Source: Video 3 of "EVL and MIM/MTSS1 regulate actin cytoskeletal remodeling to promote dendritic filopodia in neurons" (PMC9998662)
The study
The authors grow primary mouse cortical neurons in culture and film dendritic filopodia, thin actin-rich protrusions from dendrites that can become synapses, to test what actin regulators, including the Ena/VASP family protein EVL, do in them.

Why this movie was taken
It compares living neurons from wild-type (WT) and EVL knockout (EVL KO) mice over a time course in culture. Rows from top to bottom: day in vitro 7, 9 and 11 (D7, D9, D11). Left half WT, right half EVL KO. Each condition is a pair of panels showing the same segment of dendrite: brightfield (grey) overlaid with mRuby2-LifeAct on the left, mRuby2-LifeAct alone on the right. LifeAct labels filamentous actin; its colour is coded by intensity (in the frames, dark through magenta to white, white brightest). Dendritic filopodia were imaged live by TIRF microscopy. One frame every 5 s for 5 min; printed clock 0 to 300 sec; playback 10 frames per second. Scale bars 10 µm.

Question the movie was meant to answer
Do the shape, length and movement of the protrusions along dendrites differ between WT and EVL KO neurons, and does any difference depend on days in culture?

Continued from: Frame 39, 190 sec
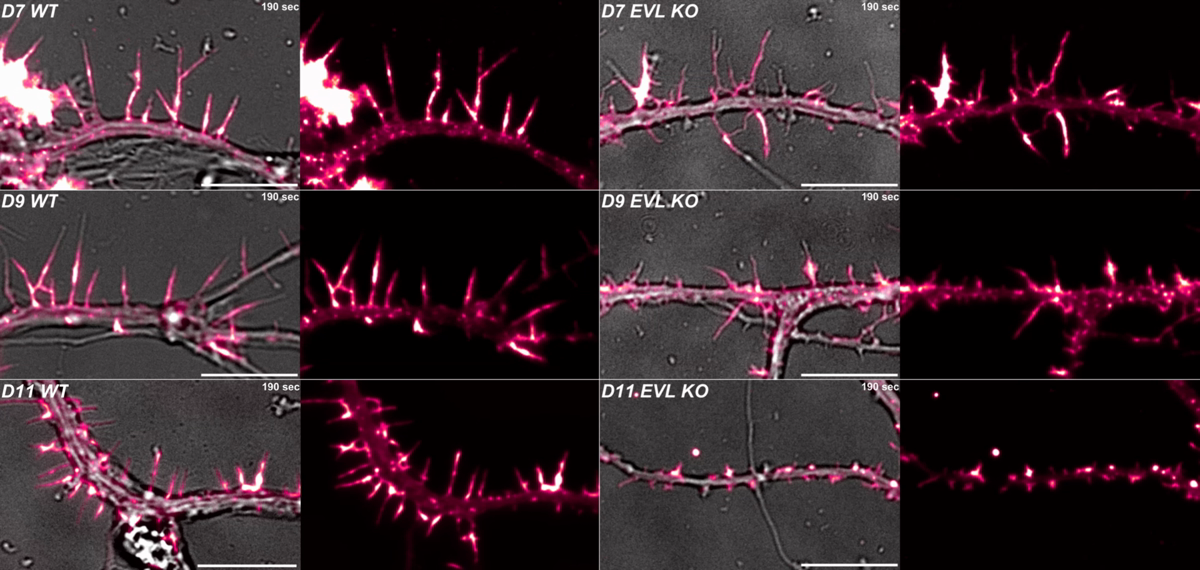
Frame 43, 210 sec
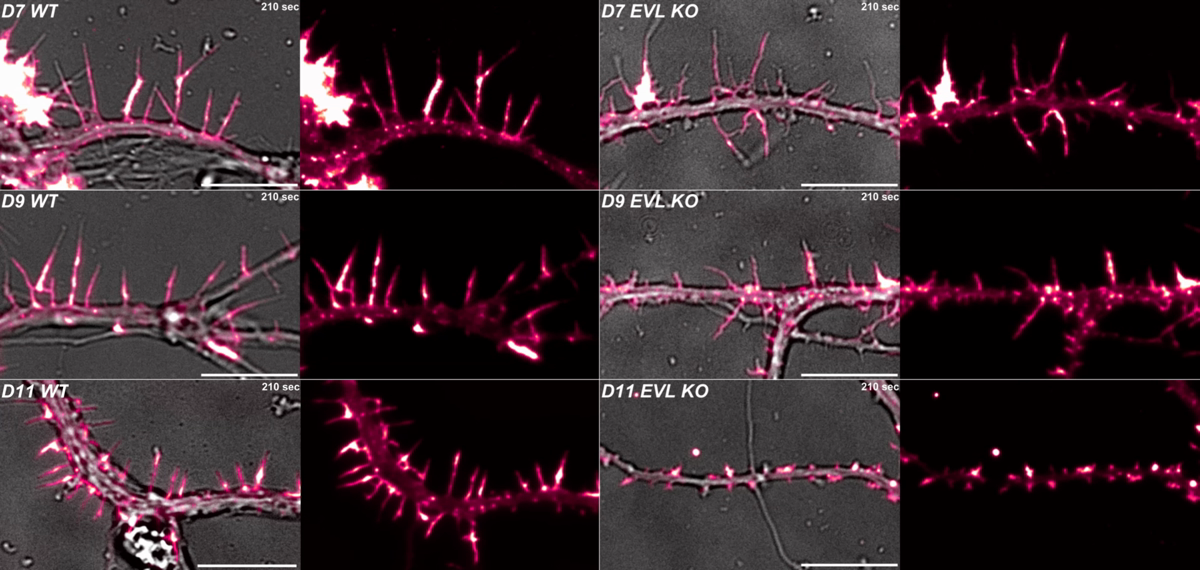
A new D7 WT filopodium has grown beside the fork: the short spike there lengthens from about 1.8 µm at 175 s to 4 µm at 205 s, over 4 µm per min, until its tip meets the oblique filopodium next to it. Its LifeAct thins as it grows, as if a fixed bundle were stretched or new filaments were few. The second filopodium fills into one dense shaft, while the forked one collects actin at the fork, where flow down its two arms could meet. The side arm itself lengthens by about 1 µm.

The D7 KO neuron also re-extends a process. Above the actin-rich column a thin free end rises over about 15 s until it stands roughly 9 µm from the dendrite, mostly beyond LifeAct, as the labelled column narrows and then broadens. Long protrusions can therefore form again without EVL at this age.

The tall D9 KO protrusion's low-shaft knob becomes a long, straight, filled shaft within about 10 s. Brightfield had shown a shaft above the knob, so this is probably refilling or uncoiling. Near the panel edge, another D9 KO protrusion's base fills with dense actin.

At D9 WT, actin thickens where the bridge meets the fork. D11 WT's right-hand prongs lose their shared base and stand as two separate protrusions, one much richer in actin. D11 KO stubs only flicker.

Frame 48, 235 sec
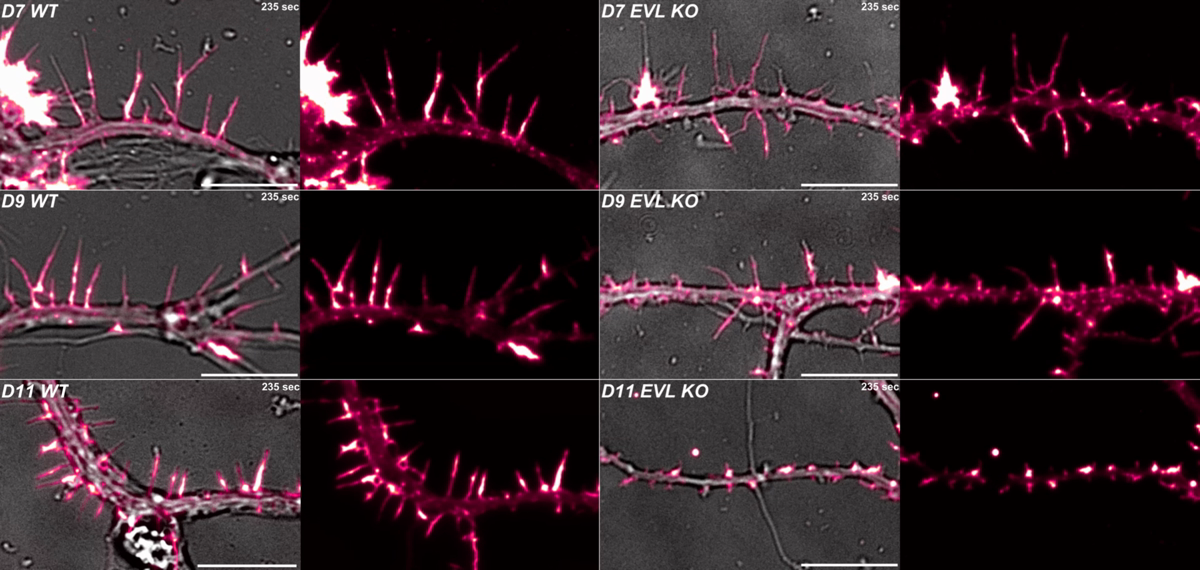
Neighbouring filopodia swap actin-rich states again, and in the D7 KO neuron both opposite-side filopodia end up filled together. The thinner one, whose LifeAct was mostly a knob near its tip, fills most of its shaft within about 20 s, while the other straightens from an arch and keeps its length. Their refilling therefore need not come at each other's expense. The unlabelled far end of the thinner one swings round to the other side over the same seconds, so settling could contribute to the brightening. The actin-rich mass beside the dendrite is now a squat, spiky block, but its thin free end still stands almost 9 µm tall in brightfield: actin has withdrawn to the base while the process stays extended.

At D9 KO, the tall protrusion stays filled and upright despite slight bending. Near the panel edge, actin surges at a protrusion's base into a dense patch of about 2.6 µm², the largest accumulation on this dendrite so far, so EVL is not needed for strong local assembly.

At D7 WT, the newly grown filopodium collapses: it drops to a strand against its oblique neighbour and shortens to a stub. The second filopodium stays densely filled, and a D9 WT filopodium beside the tallest also fills. D11 WT right-hand protrusions gain actin in separate shafts; D11 KO stubs brighten unevenly without lengthening.

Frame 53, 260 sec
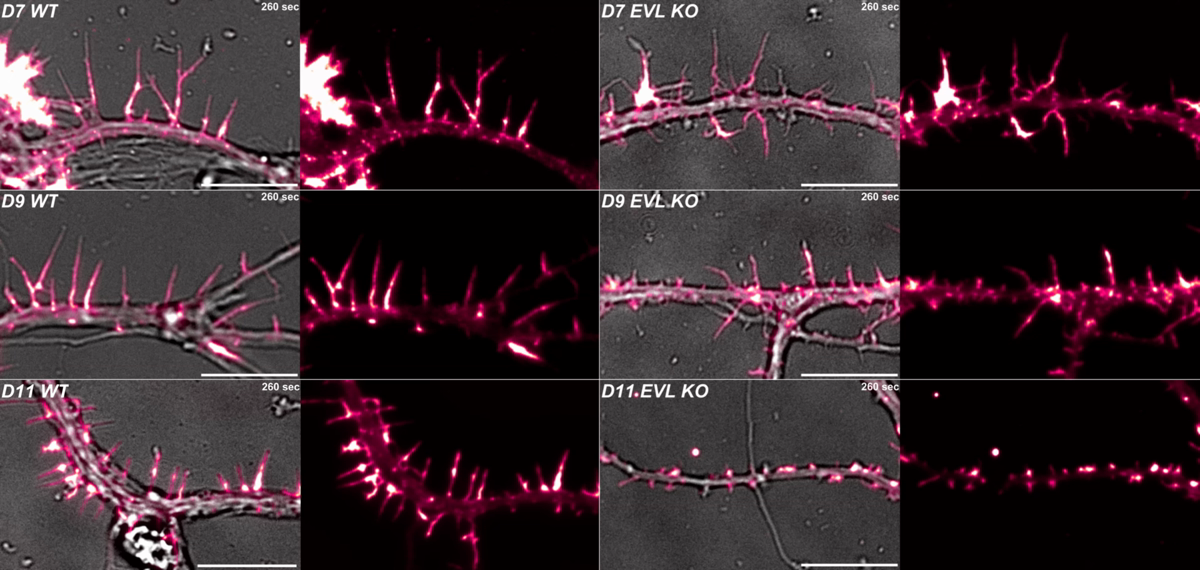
Filopodia are draining actin toward their bases and folding while most keep their footing. The tallest D9 WT filopodium again shows rearward movement: its dense streak slips about 3 µm, from mid-shaft or above to the base, over about 25 s while the shaft stays upright. Its neighbour also builds up a dense lower shaft. The compact patch on the dendrite's lower edge shrinks and nearly vanishes within about 15 s, consistent with local filament disassembly.

At D7 WT, the second filopodium thins before bunching actin again along its lower shaft. Actin also gathers where the forked filopodium meets a slender oblique neighbour.

In the D7 KO neuron, the left opposite-side filopodium buckles from a straight shaft into an actin-dense hook as its unlabelled far end curls in, so its apparent shortening is largely folding; its neighbour stays extended. Above the squat block, LifeAct climbs back into the standing free end while that end hooks over and shortens to about 7 µm. The labelled column therefore gets taller as the whole protrusion gets shorter.

At D9 KO the tall bundle persists, now for about 50 s, and the dense patch near the panel edge has mostly dispersed, so that surge lasted under a minute. D11 KO stubs still do not lengthen.

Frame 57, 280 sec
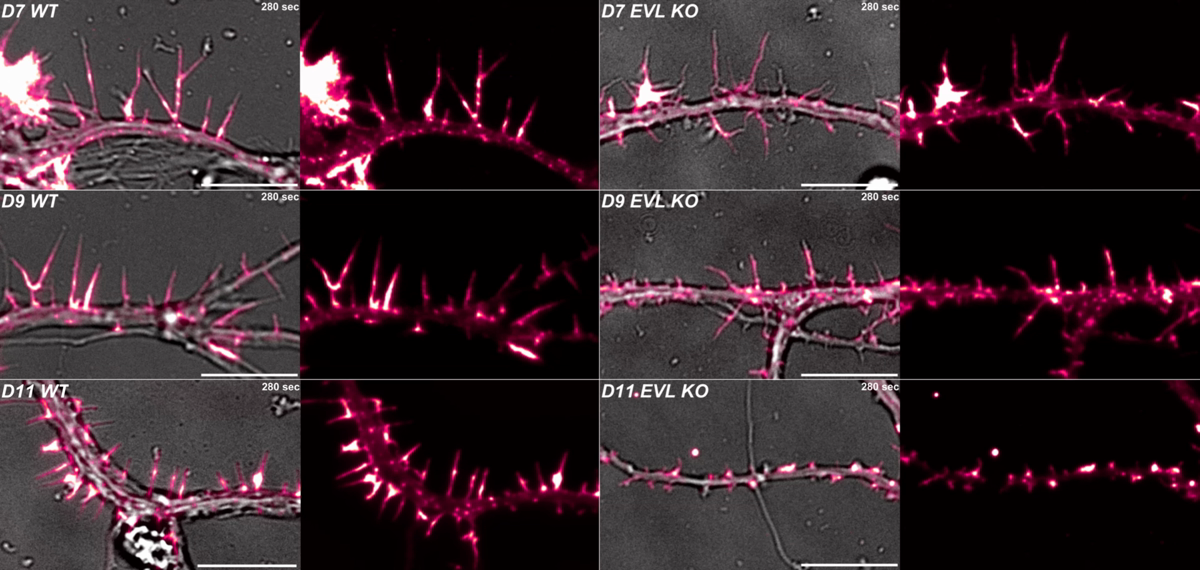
Filopodia are pulling actin into dense lower shafts or shifting it between branches, with little change in length. At D7 WT, the second filopodium's mid-shaft and low knobs give way within about 20 s to one broad wedge near the base, below a thin shaft that still stands. Rearward flow with bunching fits this best. At D9 WT, the forked pair first gathers actin in its shared stem, then loses most of it as LifeAct forms a continuous U between the arms, so filaments have probably been rearranged across the fork. The bridge beside it and the short post it reached have lost nearly all their LifeAct, yet faint brightfield outlines remain: the crosslink has emptied of actin rather than come apart. Two taller neighbours keep dense lower shafts.

In the D7 KO neuron, the free end has shortened to about 6 µm and bright actin pools in a squat block at its foot, sending strands along the dendrite. The right-hand opposite-side filopodium fades while brightfield still shows its shaft, suggesting filament loss or lifting rather than full retraction. The tall D9 KO bundle has now lasted about 70 s, though its intensity varies, and the dense patch near the panel edge is gone. D11 KO stubs remain short and rooted.

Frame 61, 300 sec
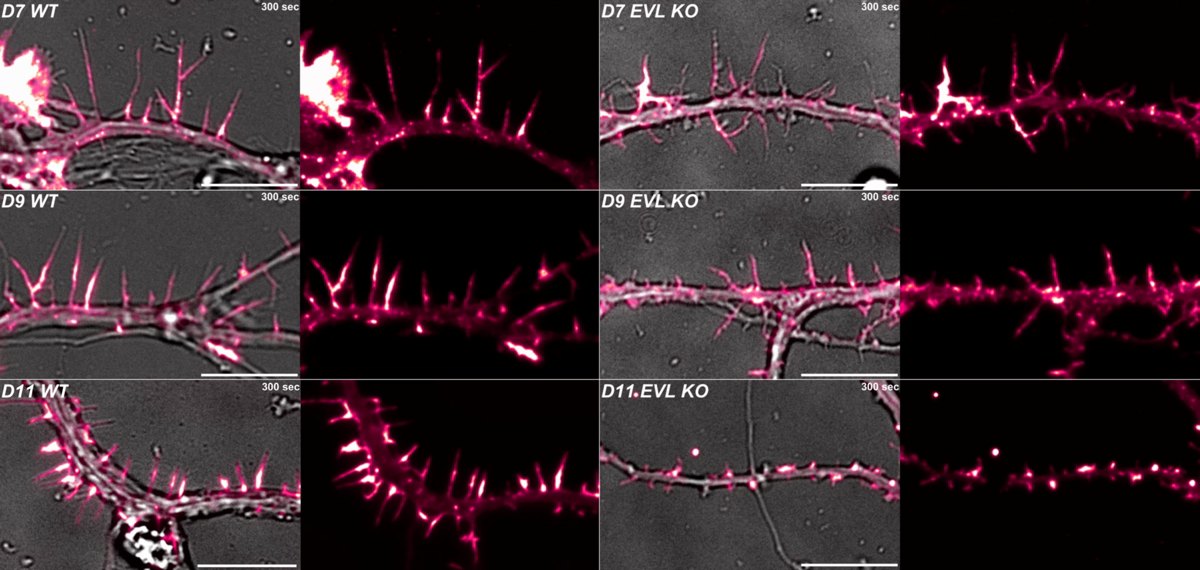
Filopodia end the movie still redistributing actin without losing their footing. At D9 WT, the U between the forked arms becomes a Y, with LifeAct filling the shared stem again. In the tallest neighbour the dense base drains while a new dense stretch appears well up the shaft within about 10 s. It does not climb from the base, so fresh assembly or bundling further out probably replaces actin that flowed in. At D7 WT, the basal wedge shrinks below a standing shaft, and the slender oblique neighbour loses LifeAct, perhaps by lifting, since a blurred process briefly remains there in brightfield.

In the D7 KO neuron, the block narrows to a column with an actin-filled foot spreading along the dendrite, and a short shaft appears between the two tall filopodia, probably a new or unfolding protrusion. The opposite-side right-hand filopodium dims while its brightfield shaft persists. The D9 KO tall bundle has lasted about 90 s.

D11 KO stubs never lengthened over the 5 min: their labelled tips sit a median of about 1 µm from the shaft's midline, against about 2.4 µm on the right-hand D11 WT branch. In these dendrites, losing EVL therefore goes with shorter protrusions late in culture rather than absent motility, though one dendrite per condition cannot establish this.

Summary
Dendritic filopodia act as rooted actin shafts whose filaments are continually rearranged. Most stayed rooted for 5 min while LifeAct shifted within seconds, and where clusters could be followed along straight shafts they tended to move toward the dendrite. In D9 WT one streak descended about 2 µm between 40 and 80 s, then vanished by 100 s; the tallest filopodium drained to its base by 260-280 s, then gained a new dense stretch well up its shaft by 300 s. The D7 WT fork kept both arms throughout, but each lost and regained LifeAct. A D7 WT spike grew to 4 µm by 205 s and collapsed by 235 s, while an actin-rich mass advanced between 80 and 165 s. In D7 KO a long free end was reeled in by 60 s and another stood 9 µm tall by 220 s. D9 KO made a transient actin surge (205-265 s). D11 WT prongs opened at 120 s and separated by 210 s; D11 KO stubs flickered without lengthening. TIRF shows only the layer near the glass, so some brightening may be settling.

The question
The movie answers partly. Length appears to differ, increasingly with age. Labelled tips lie a median of about 3.4 (WT) and 2.9 µm (KO) from the shaft midline at D7, 3.9 and 2.2 µm at D9, and 2.4 and 1.1 µm at D11. At D7 some KO protrusions are as long as WT, though many look more curved and kinked, and LifeAct misses their unlabelled ends. At D9 many KO protrusions are short while a few stay tall. At D11 the contrast is clearest: WT fingers versus KO stubs. This D11 WT dendrite is shorter than the younger ones, but a control D11 dendrite in the same study's knockdown movie keeps long filopodia (median 3.8 µm, against 1.8 µm with EVL knocked down), so a normal shortening by D11 is not established. Movement does not separate the genotypes simply: LifeAct rearranges to a broadly similar extent over 30 s in WT and KO, while D11 KO tips hardly advance. One dendrite per condition cannot establish a genotype effect.

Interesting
1. Actin content and length are uncoupled. Brightfield shafts persist while LifeAct drains and refills (D9 WT streak, 100 s; D7 WT upright arm, 160-185 s; D7 KO column, 80 and 235 s; D9 WT bridge, 280 s). A thin residual bundle may support the shaft. Fairly sure; TIRF depth is the main doubt. Test with a membrane marker, volumetric imaging and photobleaching of labelled actin.

2. The D7 KO column withdraws, waves and re-extends a free end of 8-9 µm, and its labelled part grows shorter or taller out of step with its real length. Filopodia in other cells sweep, buckle and coil through twist in their actin shaft (PMC8960877); whether that acts here, or whether missing EVL promotes it, is a guess from one protrusion. Test with 3D imaging across many neurons, EVL rescue and myosin inhibition.

3. Rearward movement appears in WT shafts and, less consistently, in a tall D9 KO filopodium. This suggests EVL is not needed for flow itself; whether it supplies assembly at the tip to match that flow remains a guess. Test by measuring flow and tip elongation separately with speckle imaging in WT, KO and rescued neurons.

